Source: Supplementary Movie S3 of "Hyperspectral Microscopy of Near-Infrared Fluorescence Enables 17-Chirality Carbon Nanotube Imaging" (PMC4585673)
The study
The authors build a wide-field near-infrared hyperspectral microscope and use it to image single-walled carbon nanotubes, which fluoresce in the near-infrared without any added dye, on glass, in cultured cells, in mouse tissue and in living zebrafish embryos.

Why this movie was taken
It is part of the live-animal test. DNA-wrapped nanotubes were injected into the cardinal vein of 3-day-old zebrafish embryos, which were anaesthetised, held in agarose and imaged within 30 minutes of injection with 730 nm laser excitation. The still images in the paper are from the tail. The movie is a single greyscale panel: bright signal is near-infrared nanotube emission, and the dim background appears to be a faint view of the tissue. No genotype is given. Scale bar 10 µm; no clock is printed, and the frame interval and exact field are not stated. The file was matched by its number and the text; that the frames are a time series rather than a wavelength scan is inferred.

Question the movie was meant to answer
Where is the nanotube emission in the living animal, and how does it behave over the course of the recording?

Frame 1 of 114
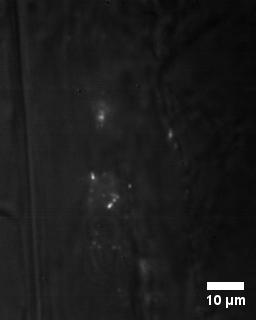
The living system is the tail of a 3-day-old zebrafish larva, where blood leaves the heart through the dorsal aorta and returns through the caudal vein, with thin vessels linking them between the muscle blocks. Nanotubes injected into the cardinal vein should be carried through this circuit as plasma particles. In other zebrafish work, anionic particles are captured quickly by scavenger endothelial cells of the caudal vein and by macrophages, so within 30 minutes nanotubes could be flowing, stuck to vessel wall, or inside cells. The recording tests which, because the nanotubes emit without added dye: carried particles should streak or vanish between frames, while held ones should persist or jiggle.

At the start, nanotube emission is concentrated in a few discrete spots, with no evenly glowing vessel lumen, so nanotubes are gathered locally, singly or in clusters. Several spots, including a short chain, sit around a faint rounded area roughly 8 µm across, about the size of a cell; this could be an endothelial cell, macrophage or blood cell, but no marker identifies it. Another pair lies along a faint tissue boundary, possibly a vessel wall. Hazier patches are probably nanotubes outside the focal plane. One frame cannot separate attachment from uptake or slow drift.

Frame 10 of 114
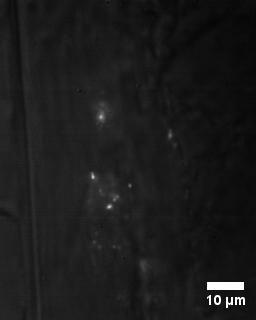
Blood is flowing past nanotubes that are mostly held in place. Faint streaks fill two tracks on either side of most spots and advance together: about 13 µm per frame along the tissue boundary, and faster, probably 20 µm or more, the opposite way on the other side. Moving blood cells in two counter-flowing vessels explain this, probably caudal vein and caudal artery; in other 3-day larvae the artery also runs faster (PMC9251365). The rounded area and hazy cluster lie between the vessels, the isolated spot on the slower vessel's inner margin and the boundary pair on its outer margin. These spots keep their places, so they are attached or inside cells, not free in plasma.

One faint spot behaves differently. It rests until frame 3 at one end of the rounded area, then travels about 4.5 µm along a curved path toward the short chain. It heads the same way as the slower vessel's blood, at about one seventeenth of its pace. Slow plasma near a wall, a creeping cell or a vesicle could carry it. Motor-driven vesicles move near 1 µm/s or less in other zebrafish cells (PMC6389722), so that reading needs blood far slower than is usual. Nearby fixed spots rule out whole-tail drift.

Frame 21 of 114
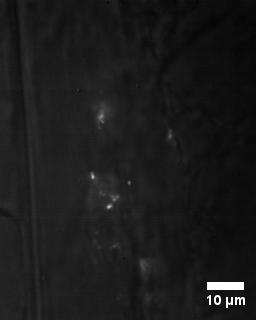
The nanotubes stay confined to the same sites, but some are held loosely enough to rearrange. The early moving spot has stopped: from frame 11 it sits beside an already present dim point short of the chain and stays there, so whatever carried it let go or reached an obstacle. Free plasma would probably have swept it on.

The hazy cluster changes most. Its single compact peak gradually gives way to several weaker points strung toward the rounded area over about 3 µm, while nearby spots stay sharp, so a whole-field focus change is unlikely. Probably its nanotubes are shifting in position, depth or orientation, either on a flexible vessel wall or inside a cell's vesicles. Fragmentation of one aggregate is also possible.

The isolated spot, fixed until now, steps by about 0.7 µm in frames 20 to 21 while its neighbours do not. It lies on the slower vessel's inner margin and steps against that vessel's flow, so simple downstream drag does not explain it; recoil of a tether, membrane movement or a short intracellular movement would. Blood cells keep streaking past at about 13 µm per frame, so the held nanotubes resist real flow.

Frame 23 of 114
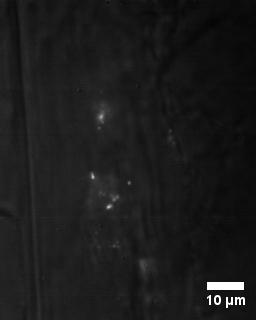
The nanotubes along the tissue boundary, on the outer margin of the slower vessel, now look loosely held too. Their brighter member has already begun to weaken and split at frame 21, and it fades stepwise to less than half its strength by frame 23 while its peak shifts about 0.6 µm along the boundary, leaving weak points strung there. The shift is downstream, so drag from passing blood may have pulled the group, though tilt or a change in depth would also dim it; a nanotube absorbs mainly light polarised along its axis. The spots around the rounded area keep their brightness and positions, so a general loss of excitation or focus is unlikely, and one dim frame cannot show detachment.

In the hazy cluster, a compact peak re-forms while the point at its lower end becomes more distinct. That partial reversal weakens the earlier idea of fragmentation and favours nanotubes jostling within a flexible attachment or a cell's vesicles.

The isolated spot stays at its new position, so its step was not a brief excursion. Streaks strengthen beside the boundary and advance together from frame to frame, as blood cells would.

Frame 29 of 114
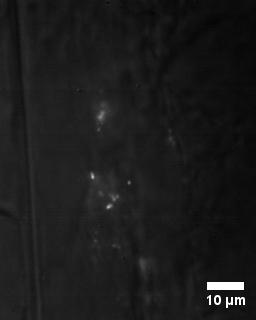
The nanotubes are still caught at the same sites and shift only within each site. In the hazy cluster, the small point at the lower end moves about half a micrometre away from the main peak by frame 27, then eases partly back. Meanwhile the peak stretches along the same axis, and a weak point appears in the gap. The cluster is therefore lengthening again after its brief compaction, which suggests nanotubes moving back and forth within a slack attachment or a cell's vesicles, with no net export. Because the point goes out and partly returns, steady carriage by blood is unlikely.

The boundary nanotubes stay dim but in place throughout, so their fading was not a momentary blink; a lasting change in tilt or depth, or loss of some nanotubes, would fit. The bright spots around the rounded area and the isolated spot hold still, giving local controls against tail movement. Streaks beside the boundary are fainter than before but still advance about 12 µm per frame, so blood keeps flowing past with fewer or less sharply focused cells.

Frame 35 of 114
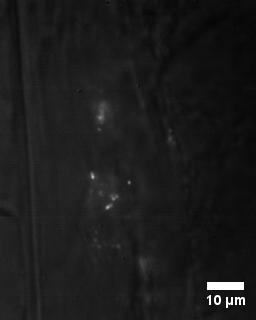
The retained nanotubes keep rearranging within their sites, with no visible export. In the hazy cluster, the elongated peak resolves by about frame 31 into two or three beads in a line. Its brightest bead shifts by less than 0.2 µm, and the lower point holds still, so this is mostly a change in which members are visible. The weak point seen earlier in the gap is gone by frame 30, so it was not a lasting bridge. Several nanotubes or small clusters probably share this site, changing depth or orientation on a slack wall attachment or in neighbouring vesicles.

The faint group below the rounded area now changes too: two loose patches become a row of weak points across the lengthwise tissue grain, and the farther end extends by roughly 1 µm. Spreading along a cell edge or membrane would fit, as would dim nanotubes coming into focus.

The isolated spot and the boundary nanotubes stay put, arguing against tail movement. A strong streak enters the slower vessel beside the hazy cluster in frame 34 and lies farther along the same curved track in frame 35. It is probably a blood cell or short train of cells, carried past nanotubes that do not follow.

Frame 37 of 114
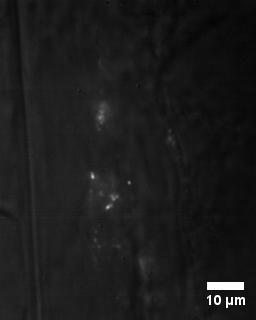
The retained nanotubes remain at their sites while individual members brighten and dim. In the hazy cluster, the main bead weakens and emission is shared more evenly along a short string. The lower point fades almost in place by frame 37, while weak emission appears between it and the main bead. Because the bright spots around the rounded area and the isolated spot hold steady, a general focus or excitation change is unlikely; small tilts or depth shifts of nanotubes on a slack attachment or inside vesicles would fit.

The faint group below the rounded area also changes: its crosswise row breaks up as the farther end dims, leaving points aligned more along the tissue grain. The earlier extension therefore now looks more like dim nanotubes changing visibility than lasting spread along a membrane.

The streak beside the hazy cluster has moved on down the slower vessel, bending with the boundary, as blood cells would. A compact bright body appears at that vessel's inner edge, about 18 µm beyond the cluster in frame 36 and about 14 µm in frame 37. It moves with the slower vessel's flow but lags behind it, as a cell or particle close to the wall would. It lacks the dark flank of the blood-cell streaks, so it could be a different cell type or carry nanotubes.

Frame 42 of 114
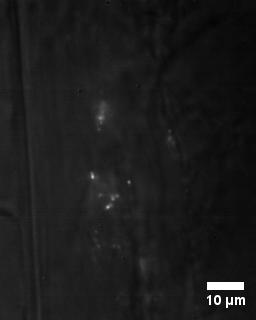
A bright body is carried past the captured nanotubes while they stay put. Probably the one seen entering at the slower vessel's inner edge, it passes beside the hazy cluster in frames 38 to 39, advances only about 2 µm from frame 39 to 40 between the cluster and the rounded area, then blurs and moves on by frame 42. Blood cells nearby cover about 13 µm per frame, so this stop-and-go passage suggests rolling or brief sticking at a wall. It could be a white cell, another blood cell or a nanotube-bearing particle; its brightness alone cannot say, and it leaves no new lasting spot.

In the hazy cluster, the lower point becomes distinct again from frame 38 at almost its old position, and emission gathers back into one main bead by about frame 40. Recovery in place favours reversible tilt or depth change over release or bleaching.

In the short chain, the upper group changes from a tight cluster to two more separate points around frame 40, while the weak spot beside it sharpens and, by frame 42, trails slightly toward the chain. This is probably local jostling. The bright spot across the rounded area and the isolated spot stay put, arguing against tail movement, and the boundary nanotubes remain dim.

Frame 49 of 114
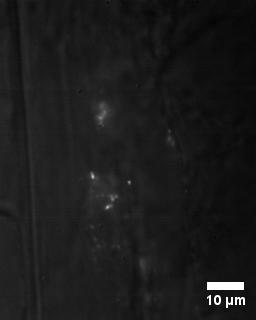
The nanotubes are still held at the same sites, and the hazy cluster again rearranges most without visibly losing material to the circulation. Around frames 45 to 47 its main bead gains a neighbour on the side away from the lower point. By frames 48 to 49 the two merge into a short oblique band about 1 µm long, while the lower point fades and only weak emission remains closer to the bead. The cluster has changed axis as well as length, so its nanotubes probably move or tilt in more than one direction. That fits a crowded group of vesicles or a loosely attached aggregate better than a single string pulled along by flow.

Beside the short chain, the weak spot spreads into a faint row toward the chain and dims, with nothing seen to cross the gap. Its trailing look in frame 42 therefore did not begin a sustained transfer. The chain's brightest member, the spot across the rounded area and the isolated spot hold still, so tail movement cannot explain these changes.

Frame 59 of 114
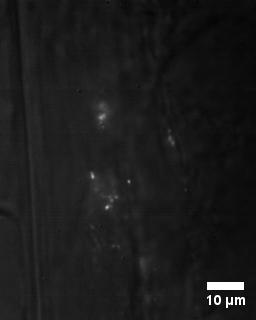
The nanotubes remain captured, but those inside the rounded area now shift over a longer path than local jostling. The weak row beside the short chain tilts from about frame 54 as its far point leaves the line and moves over 1 µm toward the bright spot across the area, away from the chain. The points left behind form a shorter string that abuts the chain's upper group by frame 59, so the gap that stayed empty before is now occupied. Members of one row are therefore separating in opposite senses. The far point moves back along part of the route the early moving spot took, against the slower vessel's flow. Vesicles in a cell or points on a mobile membrane would fit; drag by that vessel's blood would not.

In the hazy cluster, the oblique band gathers into a compact bead by frames 54 to 56, leaving a hazier patch above, and a faint lower point is visible again by frame 59. This is another reversible rearrangement.

The boundary nanotubes sharpen and partly brighten into a short row along the boundary, favouring tilt or depth change over complete loss as the cause of their earlier fading. The spot across the rounded area holds still, and the isolated spot shifts only about 0.2 µm.

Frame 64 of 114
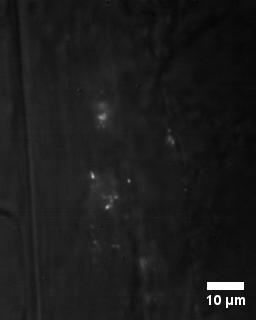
The nanotubes stay captured, with only small rearrangements at the loosest sites. In the hazy cluster, the main bead loses its oblique tilt around frame 62 and becomes a more compact, crosswise patch. Below it, the weak emission resolves by frame 64 into two points side by side, a little over 1 µm apart. This site therefore holds several separable nanotubes or small groups, which suits neighbouring vesicles or a loose aggregate better than one rigid clump. A very faint point nearly 4 µm beyond the hazy patch, present since the start, becomes clearer around frames 63 to 64 with almost no change of place, as expected of a held nanotube coming into focus or tilting.

The boundary nanotubes draw from a row into a tighter group, and a point in the faint group below the rounded area brightens from about frame 61, both probably local shifts in depth or orientation.

Within the rounded area, the point that left the string blurs and fades without reaching the bright spot, so it probably moved out of focus. The string stays against the chain's upper group, so that contact was not fleeting, though it does not prove transport. The isolated spot creeps about 0.2 µm farther in the direction of its earlier step.

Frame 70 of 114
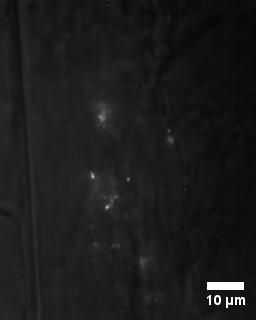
The nanotubes remain captured, but the isolated spot shows that a held particle can still creep. It moves about 0.4 µm, mostly in the first few frames, while the bright spot across the rounded area stays fixed. Its earlier displacement was a quick step; this one is spread over several frames, does not reverse and again runs against the flow of the vessel beside it. Drag by that vessel's blood would pull it the other way, so a slowly moving membrane, a creeping cell or a short vesicle movement fits better, and free plasma is excluded.

In the hazy cluster, the compact patch opens from about frame 67 into a branched group of small points reaching toward the haze above. Nanotubes there are probably changing depth or tilt again within a loose aggregate or crowded vesicles. The faint point beyond the haze weakens again by frame 68 and shifts by less than half a micrometre, fitting altered visibility better than transport.

The boundary group resolves into a small upper point and a rounder lower patch, again without leaving its site. The string beside the short chain holds its contact, and by frame 70 a weak point is again visible close to where its separated member had faded.

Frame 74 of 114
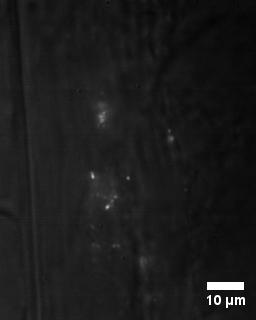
The nanotubes stay captured while a dim point inside the rounded area is on the move. The weak point that has come back into view moves about 1.2 µm toward the chain by frame 73, then stops roughly 2 µm behind the string, while the chain's brightest spot stays fixed. It keeps its identity across these frames, so real movement is more likely than successive brightening at fixed places, and it stops without joining the chain.

In the hazy cluster, the branches draw into a compact, lobed core by frames 73 to 74, with a more distinct hazy patch above and the lower points still present. This reorganisation again shows no visible export.

Blood flow through the slower vessel is now plain. A packet of streaks lies beyond the hazy cluster in frame 72, beside the boundary group in frame 73 and farther along in frame 74, advancing about 12 to 16 µm each frame, as a train of blood cells would. The boundary nanotubes on that vessel's outer margin stay in place as it passes, so they resist the flow. The isolated spot on its inner margin creeps about 0.3 µm more, still upstream.

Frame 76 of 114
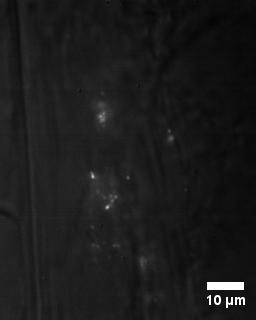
The nanotubes remain captured, and the clearest change is a reversal inside the rounded area. The dim point that had just stopped behind the string now turns and moves about 0.8 µm toward the bright spot by frame 76, so the row slants again. The chain's brightest spot and the spot across the rounded area hold still, so this is local. A turn within a few frames would suit a vesicle switching direction, a point swinging on a tether or a mobile membrane; steady plasma flow would not reverse it. The chain's upper group also shows an extra point about 1 µm from its existing one, with nothing seen to cross, so tilt or a rise into focus could explain it.

The isolated spot loses about a third of its strength while completing a small upstream shift, probably tilting or changing depth as it settles. In the hazy cluster, the core tightens slightly as its lower points weaken. The faint point beyond the haze becomes clearer near its former place, a change in visibility more than departure.

Trains of blood-cell streaks pass the boundary nanotubes, each lying about 10 to 13 µm farther along in the next frame, and the nanotubes do not follow.

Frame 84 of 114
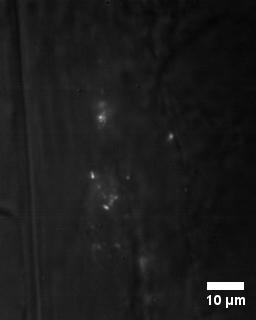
The captured nanotubes stay at their sites, but two groups that had seemed steadier now change shape. Along the tissue boundary, the small upper point and the lower patch draw together from about 2 µm to 1.3 µm apart by frame 80, the upper point making most of the move, downstream. They merge at frame 81 and form one compact, brighter spot afterwards. This suggests nanotubes on a shared slack tether, deforming membrane or neighbouring vesicles; tilt may add to the brightening.

The short chain's brightest member, long a fixed reference, turns from lying along the chain to lying across it in frames 83 to 84, so it has some freedom too. The dim point in the rounded area keeps moving toward the bright spot, over 1 µm in small steps each frame. This is opposite to the early moving spot's direction and against the slower vessel's flow.

A long bright body sweeps down the slower vessel in frames 77 to 80 at about the pace of the blood, and a smaller one lies near its inner edge beyond the hazy cluster in frames 83 to 84. Either could be a cell or carry nanotubes. The isolated spot stays dim but in place, and with the fixed bright spot rules out tail drift.

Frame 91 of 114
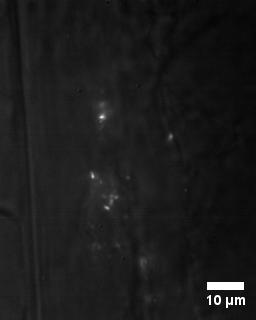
The system keeps carrying nanotubes within the rounded area. The leading dim point advances about 1.3 µm more toward the bright spot across that area, gradually until frame 90 with a slight slip back after it, while the bright spot holds still. It travels opposite to the early moving spot, over much the same ground. It keeps its identity, so this is real movement. Two-way vesicle traffic inside a cell would fit, as would sliding along a mobile membrane; steady flow in the slower vessel would not explain both directions. The point covers about 0.2 to 0.3 µm per frame while blood beside it covers about 13 µm.

In the hazy cluster, the core stretches crosswise, then gathers into one bright compact peak by frame 91 as its lower points weaken, another local tilt or depth change. The isolated spot, already weaker than before, flickers and reaches its faintest at frame 90 without moving. The boundary group elongates slightly again, while the chain's brightest member keeps its crosswise orientation.

The small bright body beyond the hazy cluster is gone by frame 86, and a larger hazy one passes down the slower vessel in frames 89 to 91, so material is still travelling in the blood without adding a lasting spot.

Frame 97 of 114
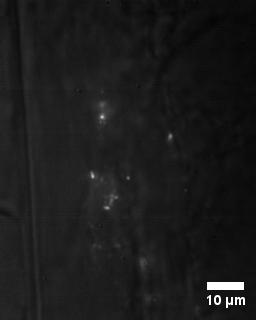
The nanotubes remain captured, and the traffic within the rounded area continues. The leading dim point shifts by about 0.8 µm, nearly all of it after frame 94, but now along the tissue more than toward the bright spot, leaving a gap of nearly 3 µm. A vesicle turning along its path would fit, as would nanotubes sliding on a slack membrane. Its pause before frame 94 and renewed advance suggest intermittent pulling more than a steady drift. In the chain's upper group, the side point nearest the bright spot fades from about frame 93, with no visible path out, so it probably tilted or left focus.

The isolated spot brightens again in place by about frame 95, so its dimming was neither departure nor permanent bleaching and fits a reversible tilt or depth change. In the hazy cluster, the bright peak becomes rounder and weaker while its lower points reappear from frame 94, again a local rearrangement. The boundary group and the bright spot across the rounded area hold their places, arguing against tail movement.

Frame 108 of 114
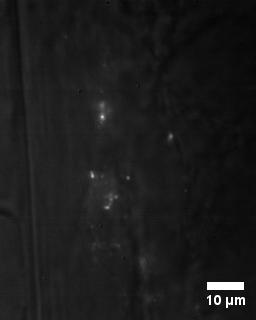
The nanotubes are still held at the same sites, but the leading dim point in the rounded area keeps moving. It shifts a further 1.2 µm or so along the tissue by about frame 101, until it lies level with the bright spot, slips back slightly and then nearly stops. The bright spot and the isolated spot stay fixed, so the motion is local. A bent path with advances and pauses would suit a vesicle carried inside a cell, though a nanotube sliding on a mobile membrane remains possible. It has now gone back along nearly the whole route that the early moving spot took, so both probably follow one structure, such as a cell edge or a cytoskeletal track. The gap of nearly 3 µm shows no delivery to the bright spot.

In the hazy cluster, the main peak stretches crosswise around frame 101, is compact again by frame 103, and later trails weak points below, another reversible rearrangement.

A very faint point brightens from about frame 101 and is clearest near frame 107, over 20 µm beyond this cluster, at the inner edge of the faster vessel. No path leads to it, so fresh capture from blood cannot be told from a nanotube entering focus.

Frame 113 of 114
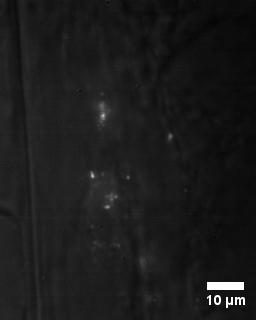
The nanotubes end the recording still captured, with movement limited to the slackest sites. In the hazy cluster, the main peak stays compact until about frame 111, then weakens and stretches as emission below it spreads into a short trail. The faint point beyond the haze brightens and, from frame 111, shifts about 0.7 µm toward the cluster, a real movement that a tether, membrane or vesicle could allow.

The leading dim point in the rounded area moves about half a micrometre more along the tissue, to within roughly half a micrometre of where the early moving spot began, and remains well short of the bright spot. The shared end point strengthens the case that both used one route. The distant point at the faster vessel's edge weakens only slightly and stays in place, so it is held for now, whether freshly caught or newly in focus.

Blood streaks still advance about 12 µm per frame past the boundary group, which does not follow. Over the recording, nanotubes are mostly retained beside and between two flowing vessels, with local rearrangement and occasional directed travel. That fits vessel-wall attachment or cellular uptake, but without a cell marker the movie cannot decide between them.

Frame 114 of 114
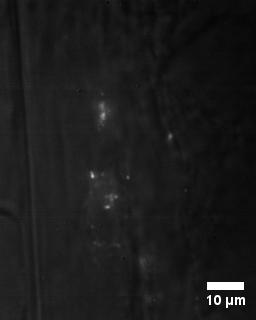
The nanotubes stay captured through the last frame, and no site visibly gains or loses material. In the hazy cluster, the main peak is slightly weaker and broader while its short trail remains. That continues the loosening seen just before, but over a single frame it is no larger than the usual flicker, so it is not a new event. The point beyond the haze, the leading dim point in the rounded area, the chain, the isolated spot and the boundary group all hold their positions.

Blood is still flowing. The streaks in the slower vessel have moved on by about 12 µm since the previous frame, so the tissue background changes beside the boundary while the nanotubes there stay put. Nanotubes keeping their places as blood cells pass fits retention on a vessel wall or inside cells, and this last frame does not separate the two.

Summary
In a 3-day-old zebrafish, particles injected into the cardinal vein travel in plasma until they stick to vessel walls or are taken up; in other work, scavenger endothelial cells and macrophages of the caudal vein clear anionic particles quickly (PMC9665412). Here blood still flows throughout. Streaks of blood cells fill two tracks, about 16 and 11 µm wide, advancing about 13 µm per frame in one and faster the opposite way in the other. These are probably caudal vein and caudal artery. Most nanotubes were already held when recording began, and nearly the same sites glow in frames 1 and 114.

Within those sites they were not rigid. The hazy cluster repeatedly lengthened and compacted. The boundary group faded around frames 21–23, then merged into one brighter spot from frame 81. Inside the cell-sized rounded area a dim spot travelled about 4.5 µm by frame 10, and a dim point later went back along the same route (frames 74–101). The isolated spot moved about 2.4 µm, mostly at frames 20–21 and 50–76. Slack attachment, mobile membrane or vesicles could explain these; tilt and depth add flicker. Without a clock, speeds can only be compared with the blood.

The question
The movie answers it partly. Behaviour is clear: emission comes from discrete spots that mostly persist (frames 1, 35, 64, 84 and 114), rearrange locally and occasionally travel (frames 1–10 and 74–101), while blood cells pass them. Steady spots rule out whole-tail drift. No lumen glows evenly. A few bright bodies do pass along the slower vessel or its inner edge (frames 36–43, 77–80 and 89–91), some in stop-and-go fashion; they could be cells or carry nanotubes.

Location is now better placed. The rounded area and hazy cluster lie between the two vessels, where the venous plexus and blood-forming tissue would be expected. The isolated spot is on the slower vessel's inner margin and the boundary group on its outer margin. No marker shows whether the holders are endothelium, macrophage or something else, so wall attachment and uptake both remain possible.

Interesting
1. Dim points inside the rounded area used one route in both directions, at about 0.8 µm per frame outward and 0.2 µm per frame back. Confidence in the movement is high, in the cause low. Two-way vesicle transport is tempting, but motor-driven organelles in zebrafish neurons move near 1 µm/s or less (PMC6389722). The outward run was about one seventeenth of the blood's pace, so it would need blood below about 20 µm/s; published peak flow in the tail is near 1 mm/s (PMC9251365). The true frame interval would decide this at once, and endosome and macrophage reporters with nocodazole would test the rest.

2. The isolated spot moved repeatedly against the flow of the vessel beside it, then held. Confidence in the shift is high. A tether slipping downstream would go the other way, so a creeping cell or moving membrane is more likely. Briefly stopping the heart would show whether the creep needs flow.

3. The boundary group and the isolated spot lost and regained brightness without leaving, which suggests reversible tilt or depth change more than release. Confidence is moderate. Polarisation-resolved excitation with fast focal stacks would separate tilt from depth.

